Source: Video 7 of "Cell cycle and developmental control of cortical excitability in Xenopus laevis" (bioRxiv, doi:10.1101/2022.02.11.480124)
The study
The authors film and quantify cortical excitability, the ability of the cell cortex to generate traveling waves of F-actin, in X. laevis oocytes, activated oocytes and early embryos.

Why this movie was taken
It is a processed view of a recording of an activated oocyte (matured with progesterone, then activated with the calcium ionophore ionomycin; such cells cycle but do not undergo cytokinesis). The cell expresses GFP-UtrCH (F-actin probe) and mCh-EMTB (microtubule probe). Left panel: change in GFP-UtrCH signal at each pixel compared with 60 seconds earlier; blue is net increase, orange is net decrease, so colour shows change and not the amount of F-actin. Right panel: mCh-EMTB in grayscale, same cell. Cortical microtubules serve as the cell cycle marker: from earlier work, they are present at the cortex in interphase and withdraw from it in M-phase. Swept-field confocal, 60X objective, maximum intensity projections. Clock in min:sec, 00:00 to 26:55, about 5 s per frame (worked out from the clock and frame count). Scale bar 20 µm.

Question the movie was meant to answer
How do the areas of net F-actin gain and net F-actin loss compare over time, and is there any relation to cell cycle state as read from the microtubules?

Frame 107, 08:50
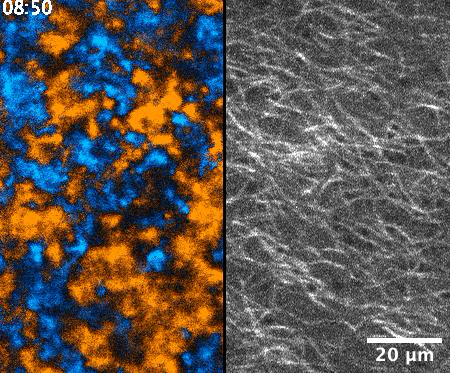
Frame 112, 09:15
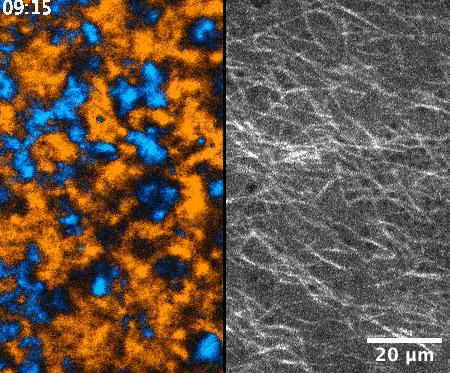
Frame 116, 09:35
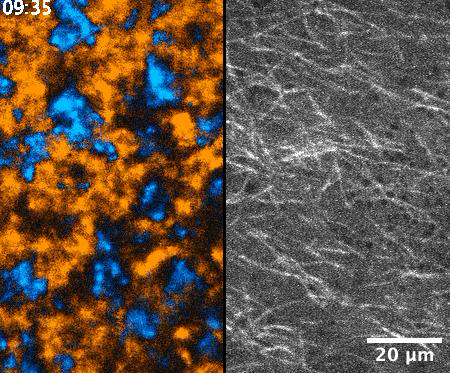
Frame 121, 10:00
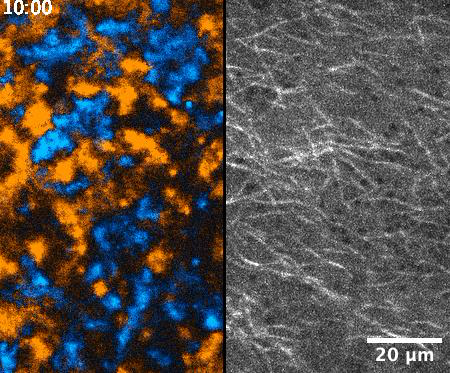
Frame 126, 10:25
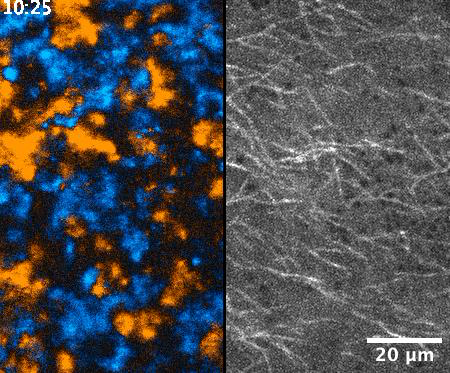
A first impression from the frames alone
Actin bouts are strongest and most isolated while microtubules are already leaving. Frames: from about 08:25 to 11:35 the UtrCH difference patches become compact, sharply bounded and often saturated. From about 09:55 to 11:00 they are separated by wide stretches of cortex with almost no change. Earlier interphase (00:00 to 07:40) shows smaller, softer patches that nearly tile the field. So turnover does not simply decline into M-phase: it passes through a regime of few, large pulses on an inert background before stopping. Inference: rising Cdk1 may first raise the excitation threshold or lower baseline F-actin, moving the cortex from near-continuous oscillation to sparse large excitable pulses. An interphase-on, M-phase-off model would miss this intermediate state.

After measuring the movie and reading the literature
Actin waves thin out as mitosis begins
As one frog egg enters mitosis, its surface actin waves shrink for about two minutes to scattered patches on a dark, quiet surface before nearly stopping; the source paper already plots this at five mitoses, and the patches are sparser but no brighter or larger.

The frog egg cortex carries F-actin waves that fade as the cell enters M-phase. The first reader saw the fading pass through a stage of few, strong, isolated patches on inert cortex, in a map of 60-second changes. The test is the undifferenced signal. What no movie here can test is the proposed cause: Cdk1, Rho and threshold are not imaged, and only one cell, at one mitotic entry, is filmed at this resolution.

Movie 6 is the same recording turned by 90 degrees: microtubules match at r up to 0.98 with a 12-frame offset. 

In its raw F-actin the sparse stage is there. Bright area falls from 44% to 14% of the field, dark cortex rises from 13% to 53%, and pulses per site drop from 0.58 to 0.37 per minute. Cover is lower in 39 of 40 blocks. Microtubule density falls over the same minutes, while that channel's background stays level, and later recovery rules out bleaching.

The word 'strongest' holds only in part. The largest 60-second changes do occur then, and contrast relative to the mean is highest. But they are losses: the 99th percentile of loss rises to 161 while that of gain stays at 107-129. Pulses are not brighter: peak level is higher in only 9 of 40 blocks (16 of 40 in a slightly earlier window), median prominence rises only briefly, and patch size and correlation length are unchanged in the difference map. The vivid orange marks dismantling without replacement.

Two of two cycling embryos at low magnification agree in outline. Skew rises at 3 of 3 dips in mean F-actin in one, and at 6 of 6 and 5 of 6 in two regions of the other; the rise in contrast is small in the first. A third region was dropped for furrow or edge effects and gave negative skew. The cycloheximide embryo dips once and never again, though its skew barely moves.

The paper reports the stage. Figure 3 plots occupancy dipping at five of five entries and shows scattered patches on black in early mitosis. The text gives 60% to 30%, then 80%, and calls the waves sparse during the surface contraction wave tied to Cdk1. Supplemental Figure 4 has peaks and troughs both lowest near entry, and Supplemental Figure 3 shows repeated dark bands before quiet ones.

So the intermediate state is real and published; larger pulses are not seen; the mechanism is open. Active Rho imaged through M-phase entry in several cells could separate a raised threshold from faster disassembly.

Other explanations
1. Display or 60 s difference artefact: rejected for sparseness, which is in the raw. It accounts for much of the vivid look: loss saturates while gain does not, and darker cortex probably carries less shot noise (inference). 0.04 for sparseness.
2. Focus loss or cortical retreat: unlikely. EMTB median steady at 86-91 through 08-13 min, microtubules stay sharp, F-actin recovers. No z-stack was available to test it directly. 0.02.
3. Bleaching: rejected, the signal later exceeds its earlier level.
4. Raised threshold giving sparse, large excitable pulses: sparse fits; large fails (9 of 40 blocks; patch size flat). F-actin alone cannot separate threshold from faster disassembly or less nucleation. Untested; perhaps 0.25 as part of the mechanism.
5. Lower baseline F-actin: seen (local minima about 39 to 23), but peaks fall too. It can explain the higher relative contrast, not larger pulses.

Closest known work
Nearest: the source preprint 10.1101/2022.02.11.480124 (opened), same movie, same sparse state, same early-mitosis timing. Left as new: only the separation into fewer firings at unchanged patch size, in one cell.
Published version PMC9635278: tried, not in the open collection.
PMC10918254 (opened for passages): summarises the same changes in period and amplitude, calls them modest, does not stress the sparse state.
PMC9206115 (opened for passages): Rho/RGA-3/4 circuit in frog and starfish; passages read do not address sparse F-actin at mitotic entry.
PMC5636809 (opened for passages): Cdk1-shaped surface contraction waves through RhoA in starfish; different readout.
PMC13281794 (abstract opening only): mitotic Cdc42 waves in mast cells; different cell and question.

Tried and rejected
Direct unrotated matching of Movies 6 and 7 failed; 90-degree rotation solved it. Patch enlargement: none in correlation length or hot-patch area, and smaller at a fixed raw threshold. Travelling front: half-fall from raw frame 110 at the top to 128-132 low down, not monotonic; no speed claimed. Whole-field ROI of movie 5 was spoiled by furrows; a third ROI, 'm5 leftlow', gave negative skew (r(CV,skew) -0.68) and was dropped from counts as probably furrow or edge affected. Embryo cover below the pre-dip median fell at every dip (0.50 to 0.00-0.36), but that follows from choosing dips in the mean, so it is not counted as support. Detected rate uses a fixed 25-grey prominence, so dimmer pulses would be missed.

